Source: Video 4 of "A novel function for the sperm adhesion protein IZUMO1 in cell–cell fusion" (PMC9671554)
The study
The authors express mouse gamete surface proteins, including the sperm protein IZUMO1 and its egg receptor JUNO, in cultured mammalian cells that normally do not fuse, and test with live imaging and content mixing assays whether any of them can make cells fuse.

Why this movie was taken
It is part of the live imaging assay. BHK (baby hamster kidney) cells were transfected with cytoplasmic RFP and a mifepristone-inducible plasmid for IZUMO1 tagged with Venus at its C terminus. This file is the single green channel (IZUMO1-Venus), displayed in greyscale, of a two-colour movie; the RFP and bright-field channels are not shown. Single panel. Spinning disk confocal, 10x dry objective; imaging began 3-4 h after mifepristone was added, one frame every 6 min for 12 h. The printed clock (h:min from start of observation) runs from 00:06 to 12:00. Scale bar 50 µm.

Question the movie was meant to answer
When and in which cells does IZUMO1-Venus signal appear after induction, and how do the cells carrying it behave over time, alone and in contact with each other?

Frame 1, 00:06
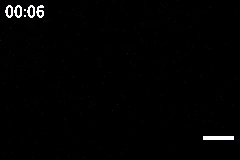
The BHK cells are at or before the start of visible IZUMO1 production: 3-4 h after mifepristone, no cell stands out from background, and the scattered faint specks look like detector noise. The dark field does not mean it is empty, because cytoplasmic RFP and bright field, which would show the cells, are not displayed.

In mouse fertilization, IZUMO1 is a single-pass membrane protein that sperm expose after the acrosome reaction. Its ectodomain binds JUNO, a GPI-anchored protein on the egg, and this adhesion is essential for gamete fusion. Whether IZUMO1 also helps merge the membranes is the question. BHK fibroblasts normally stay mononucleate, so they offer a test background without other sperm proteins and, presumably, without JUNO.

In inducible systems of this type, mifepristone activates a chimeric transcription factor that drives the transgene. The protein must then be translated, folded and glycosylated in the ER, and carried through the Golgi to the surface. Venus, on the cytosolic tail, must also mature before it shines, so signal lags behind transcription. Low-level IZUMO1 could therefore already be present below detection.

Transfection should make expression patchy, so the test is which cells light up, and whether they stay separate or merge on contact.

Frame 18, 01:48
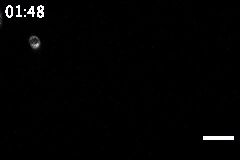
One BHK cell has now made enough IZUMO1-Venus to be seen, and a second is starting at the edge of the field. The first cell is at most a hint at 00:54, faint but clear by 01:12, and steadily brighter through 01:48, so visible signal begins roughly 4-5 h after mifepristone. This gradual rise fits continuing synthesis plus Venus maturation. Its neighbours stay dark, probably because they lack the plasmid, carry few copies or are still below detection.

Within the cell, IZUMO1 surrounds a darker centre and is strongest on one side. The roughly 20 µm ring probably reflects protein in the ER and nuclear envelope around the nucleus, with the bright side perhaps Golgi or thicker cytoplasm. A rounded cell with IZUMO1 at its surface could look similar at 10x, so surface delivery is not established.

The two visible producers are apart, so fusion has not yet been tested between them.

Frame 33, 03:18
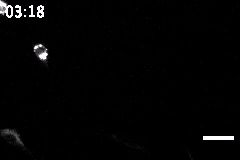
The first BHK cell keeps accumulating IZUMO1 and is concentrating it into discrete sites. Until about 02:18 the signal was a fairly smooth ring with one strong side. From 02:30 patches appear at the opposite pole, and by 03:18 bright clumps surround a centre that stays dark. The clumps may be Golgi and post-Golgi carriers, endosomes, or overexpressed protein held in the ER. Local build-up at the surface is also possible at this resolution.

This cell now has a faint tapering process and has shifted nearly 20 µm towards it. It therefore looks like an attached, polarized fibroblast, which favours the earlier reading of the dark centre as a nucleus.

Induction is staggered: the edge cell has brightened strongly, a spread cell below emerges between 02:12 and 02:24, and at least one more slender, very faint cell follows from about 02:54. Differences in plasmid dose probably contribute. The bright producers remain separate, so their fusion is still untested.

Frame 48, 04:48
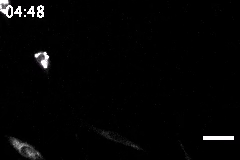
The BHK cells now show two distinct IZUMO1 distributions. In the spread cell near the lower edge, signal rises and, from about 03:48, fills a spindle-shaped body around one dark oval, with a faint rim. This fits ER and nuclear envelope around a single nucleus, and supports the nuclear reading of the first cell's dark centre. The cell has also moved or extended roughly 25-30 µm away from the side edge.

The first cell instead gathers IZUMO1 into fewer, larger clumps, and its dark centre narrows. Carriers or endosomes may be clustering or fusing, or retained protein may be aggregating; saturated spots could also merely appear to join. Higher dose or earlier onset may explain the difference. The cell creeps another 10-15 µm in its process's direction, staying compact.

The slender cell brightens gradually into a spindle about 80 µm long, extending the staggered onset. No visible producers have met, so fusion remains untested.

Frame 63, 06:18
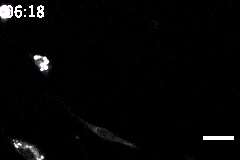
The BHK cell at the lower edge is now sorting IZUMO1 from a diffuse network into discrete compartments, as the first cell did earlier. Signal builds beside its nucleus around 05:06-05:18, then puncta multiply toward both ends by 05:30 as the diffuse signal dims. This order fits ER-to-Golgi export feeding post-Golgi carriers or endosomes, although aggregation remains possible. The lag from first visibility is about 3 h, against 1-1.5 h in the first cell, perhaps reflecting lower expression.

The slender cell is a step behind, with a faint rim outlining one oval nucleus. A thin process becomes visible toward the first cell, ending roughly 30 µm short; it may be growing, or simply filling with detectable IZUMO1. Its opposite tip retracts about 10 µm and the nucleus shifts the same way, suggesting migration.

The first cell keeps its clumps and barely moves, while the edge cell becomes a compact, saturated mass, possibly rounding. No contact between visible producers is evident yet.

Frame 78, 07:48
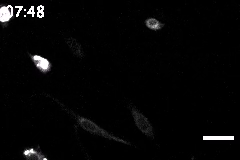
More BHK cells are only now reaching detectable IZUMO1, so onset stretches across the population to about 11-12 h after mifepristone. A compact cell, barely hinted at 06:18, brightens into a ring around one dark centre, probably ER and nuclear envelope. A spindle cell beside the slender one goes from a trace at 07:30 to clear at 07:48, when another faint cell appears near the first.

The slender cell shifts its nucleus about 25 µm into its long process while its rear retracts about 10 µm, supporting migration. Its IZUMO1 stays diffuse, perhaps because dose is low. The process bends past the first cell, remaining about 35 µm away. A faint filament from below, probably another cell's process, lengthens to the slender cell's side by 07:48; contact is possible, but no merging is visible.

The first cell's clumps blend into a saturated mass hiding its nucleus. The lower cell withdraws one end by 25-30 µm, drawing its puncta together as it leaves the field.

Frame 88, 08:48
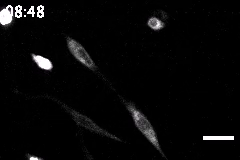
Two BHK cells making IZUMO1 are now being joined by a long, thin process, the first good contact between producers. The later starter, barely detectable at 07:48, brightens quickly and nearly matches the spindle cell. A faint process leads from it by about 08:30, and signal spans the roughly 70 µm gap faintly by 08:48. In the companion bright-field movie a thin lamella advances from this cell across the gap from about 08:24, so the process grows rather than merely filling with IZUMO1.

That movie also shows the two are sisters from a division at about 03:30. Their thin link parted by about 07:12, and focal planes at 07:48 show them apart, so this is renewed contact, not a leftover division bridge. Each body keeps its own nucleus, and the later starter brightened first, so its own synthesis explains the signal. Fusion is not shown yet.

The slender cell's process lengthens by 25-30 µm while its rear retracts about 10-15 µm, continuing its migration. The first cell narrows around its saturated signal, perhaps contracting under stress. The compact cell concentrates IZUMO1 on one side of its nucleus, possibly in the Golgi, while a faint patch emerges beside it, perhaps a neighbour switching on.

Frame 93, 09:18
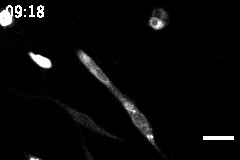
The two joined BHK cells are being drawn together, mostly because the later starter migrates along its process toward its partner. Its rear taper thins and, between 09:06 and 09:12, is replaced by a blunt end, as if an adhesion had let go. Its nucleus advances about 44 µm while its partner's moves about 8 µm, and the distance between them falls from about 145 to 95 µm. The link thickens and fills steeply with IZUMO1 from 08:54, yet both nuclei stay separate. Overlap could produce this, and this channel cannot show mixing. The study's legend for the merged movie of these cells, however, reports cytoplasmic mixing at 09:00, so fusion is the better reading.

The partner begins sorting IZUMO1 into puncta, first at its far end around 09:00, then also on the contact side of its nucleus. This comes about 1.5 h after first visibility, as in the first cell. The later starter lacks comparable puncta, so membrane compartments have not become uniform.

Beside the compact cell, the faint patch resolves into a dimmer rounded body, supporting a newly expressing neighbour. Despite contact, their signals remain distinct.

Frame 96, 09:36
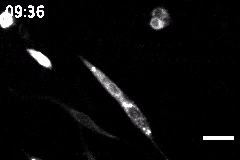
The joined BHK cells are compacting into what now looks like one spindle with two nuclei, as expected if their cytoplasm became continuous around 09:00. The gap between nuclei falls from about 95 to 50 µm in 18 min. The later starter's nucleus still travels farther, about 26 µm, but its partner's now moves about 15 µm the other way, and the narrow neck fills until it disappears. In the study's movie of cells expressing EFF-1, a known fusogen, a touching pair likewise ends as one spindle with adjacent nuclei. Two contracting or overlapping cells could look the same in this channel alone.

IZUMO1 gathers between the nuclei, from a short patch at 09:24 to a bar across the body by 09:36. This is perhaps Golgi or carriers beside the partner's nucleus; enrichment at a former contact is also possible. The later starter also forms a bright cluster behind its nucleus, making the pair more alike, though its own sorting could explain that.

The compact cell's neighbour brightens into its own ring, with both dark centres still separate. Near the first cell, another cell becomes barely visible by 09:36.

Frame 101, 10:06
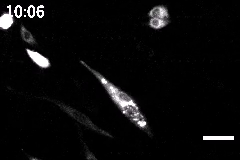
The joined BHK cells are bringing their nuclei almost side by side, from about 50 to 23 µm apart, within one shortening body. The later starter's nucleus covers most of the distance, about 20 µm against its partner's 9. Between 09:54 and 10:00 the partner's trailing process withdraws by over 30 µm, as if an adhesion had let go, so contraction of the ends probably helps to gather the nuclei in what bright field shows as one spindle outline.

IZUMO1 broadens from a bar into a bright band between the nuclei, fitting pooled Golgi and carriers or a contact-enriched surface. The partner's side fills with puncta while the later starter's stays more diffuse, with a few clusters. Membrane compartments are therefore not thoroughly mixed. This need not contradict a shared cytoplasm, because organelles can mix slowly after fusion.

The compact cell and its neighbour now have similar IZUMO1 signal, but continued synthesis could explain this, and their rings stay distinct. Beside the first cell, the cell that was a trace at 09:36 brightens around one nucleus.

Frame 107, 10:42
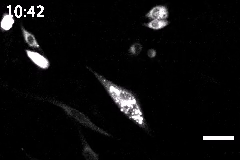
The joined BHK cells have stopped drawing together and are now becoming more alike inside. Their nuclei stay roughly 20-25 µm apart. The later starter's IZUMO1 cluster travels about 20 µm towards its nearly stationary nucleus and merges with a nearby patch by about 10:30, fitting inward transport of Golgi elements or endosomes. From 10:24 to 10:42 puncta also multiply around that nucleus. Exchange of organelles in a shared cytoplasm would do this, and so would the cell's own sorting, about 2.5 h after onset.

The compact pair is still two cells. The earlier starter flattens and shows short processes on both sides, while a dark cleft sharpens between the two IZUMO1 signals by 10:24 and persists at 10:42; bright field shows a boundary line there too. The companion movie has them side by side from the start, yet one switched on more than 2 h before the other, so long contact had not merged them.

Two cells begin IZUMO1 production almost together, from traces at 10:06-10:12. They are sisters: bright field shows their mother in metaphase at 06:48. One is already spreading. The late cell beside the first brightens and shifts about 8 µm towards it, still distinct.

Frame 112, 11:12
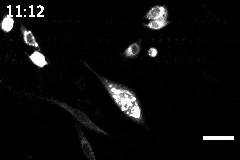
The joined BHK cells keep loading IZUMO1 into puncta, which now crowd almost the whole shared outline and hide the later starter's nucleus. The partner's end cluster moves inward by about 10 µm as the body shortens, while the opposite process thins and reaches slightly farther. This fits one cell containing both sets of organelles, but two packed cells each sorting cargo would look similar, so the uniformity adds little to the mixing reported at 09:00.

The first cell abruptly rounds: after holding its oval to 11:00, it shortens by about a quarter by 11:12, leaving fine points like retraction fibres. It may be contracting under overexpression stress or entering mitosis. Its late-expressing neighbour gains bright clumps around one nucleus and stays separate.

The two recent starters diverge, one spreading with IZUMO1 on one side of its nucleus, perhaps Golgi, while the other stays round and brightens faster.

In the compact pair, the cleft narrows and is partly filled. Closer apposition is sufficient to explain this, as would the start of merging, and both nuclei remain apart.

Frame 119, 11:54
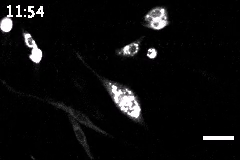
The first BHK cell finishes rounding and is drawn against its late-expressing neighbour, so another pair of producers now meets. Its points withdraw in turn, its centre shifts about 5 µm towards the neighbour, and a thin link seen from 11:18 becomes a thick neck by 11:48. The neighbour keeps its ring around one nucleus, and saturation hides any boundary, so this shows contact, perhaps adhesion, but not mixing. No division has followed the rounding.

In the compact pair, the cleft disappears by about 11:30, and IZUMO1 puncta fill the space between two nuclei in one rounded outline. The boundary line in bright field also fades. These long-touching cells may therefore have just fused, but tight overlap fits too.

The faint lower cell moves its nucleus about 20 µm up to the slender cell, confirming that the filament was its process. They overlap without visible merging, both diffuse and dim.

The spreading recent starter forms perinuclear puncta from 11:30-11:36, about 1.5 h after onset, repeating the first cell's sorting. The long-joined pair changes little beyond extending its thin process.

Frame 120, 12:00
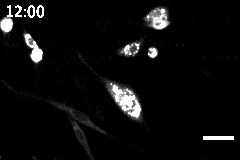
The BHK cells change little in these last 6 min. The first cell loses its remaining side point and becomes almost spherical, with no division visible, so stress-related contraction or mitotic rounding both remain possible. It stays necked to its neighbour, whose IZUMO1 ring still encloses one nucleus. The spreading recent starter resolves its perinuclear IZUMO1 into more discrete puncta, continuing its sorting, while its rounded companion stays separate.

In the compact pair, the earlier starter's part remains a bright crescent around a small dark nucleus and the other is dimmer and punctate, its nucleus less distinct. This inequality hints at incomplete mixing but cannot exclude fusion. The long-joined pair holds its shared outline.

Across 12 h, IZUMO1 appeared cell by cell, usually diffuse before punctate in the brighter cells. Producers met repeatedly, and two pairs came to look like single bodies without an egg. For the spindle pair the study reports cytoplasmic mixing, so IZUMO1 probably fused it; later work by the same group states that IZUMO1 fuses cells without needing JUNO [PMC10883674]. The compact pair still lacks a mixing test.

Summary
After mifepristone, BHK cells synthesise IZUMO1-Venus on their own schedules, probably reflecting plasmid dose. None is detectable at 00:06. The first cell is clear by 01:12, and others start as late as about 10:06. IZUMO1 first spreads diffusely around a dark nucleus, probably in ER. In brighter cells it then gathers into puncta, perhaps Golgi, carriers or endosomes, after about 1-3 h; dim cells stay diffuse.

Producers elongate, migrate and meet. Two spindle cells are linked by 08:48, and their nuclei close from about 145 µm apart then to about 23 µm by 10:06. They share one outline, packed with puncta, to 12:00. Companion bright-field movies show that they are sisters that had parted by about 07:12 and met again, and the study's legend reports cytoplasmic mixing at 09:00. A compact pair, in contact from the start, keeps a cleft until 10:42 and loses it by about 11:30. The brightest followed cell rounds from 11:12 and necks to its neighbour by 11:48, while two dim cells overlap. These meetings occur without eggs and, presumably, without JUNO, so IZUMO1 on both cells probably fused the spindle pair; the other meetings show contact only.

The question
Onset is answered clearly: between 00:06 and 12:00 individual cells switch on, from about 4-5 h to beyond 13 h after mifepristone, among many cells that stay dark. Behaviour alone is also clear: 04:48 shows diffuse and clumped cells, and later frames show migration, sorting and rounding.

Behaviour in contact is answered only in part by this channel. At 09:18 two linked spindle cells have separate nuclei; at 10:42 they share one body. IZUMO1 signal cannot show cytoplasmic mixing because each partner makes its own. The companion movies and legend supply what is missing: separation before contact, then mixing at 09:00. This argues for true fusion rather than failed division. At 12:00 the compact pair also looks like one body, but nothing tests its mixing. Later work states that IZUMO1 fuses cells independently of JUNO [PMC10883674].

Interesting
1. In the spindle pair, nuclei converge over about 80 min, then stay roughly 20-25 µm apart. A pair expressing EFF-1, a known fusogen, ends similarly with adjacent nuclei in one spindle. Gathering in shared cytoplasm and contraction of both ends probably both contribute. Microtubule and myosin inhibition after proven fusion would separate them.

2. IZUMO1 forms a bar, then a band, between those nuclei (09:36-10:06). It could mark enrichment at a contact, as in adhesion, or Golgi and carriers that happen to lie there. Because mixing is dated before the bar and it lies beside the partner's nucleus, I lean towards Golgi. Surface antibody staining without permeabilisation, a Golgi marker and higher-resolution imaging would test this.

3. The brightest cells compact or round: the first cell is saturated by 07:48 and nearly spherical at 12:00, without dividing. Overload of the secretory pathway may stress cells, or this may be mitotic arrest. The link to expression is tentative, from few cells. Mifepristone titration, ER-stress, caspase and DNA reporters, with a non-fusogenic membrane protein as control, would test it.

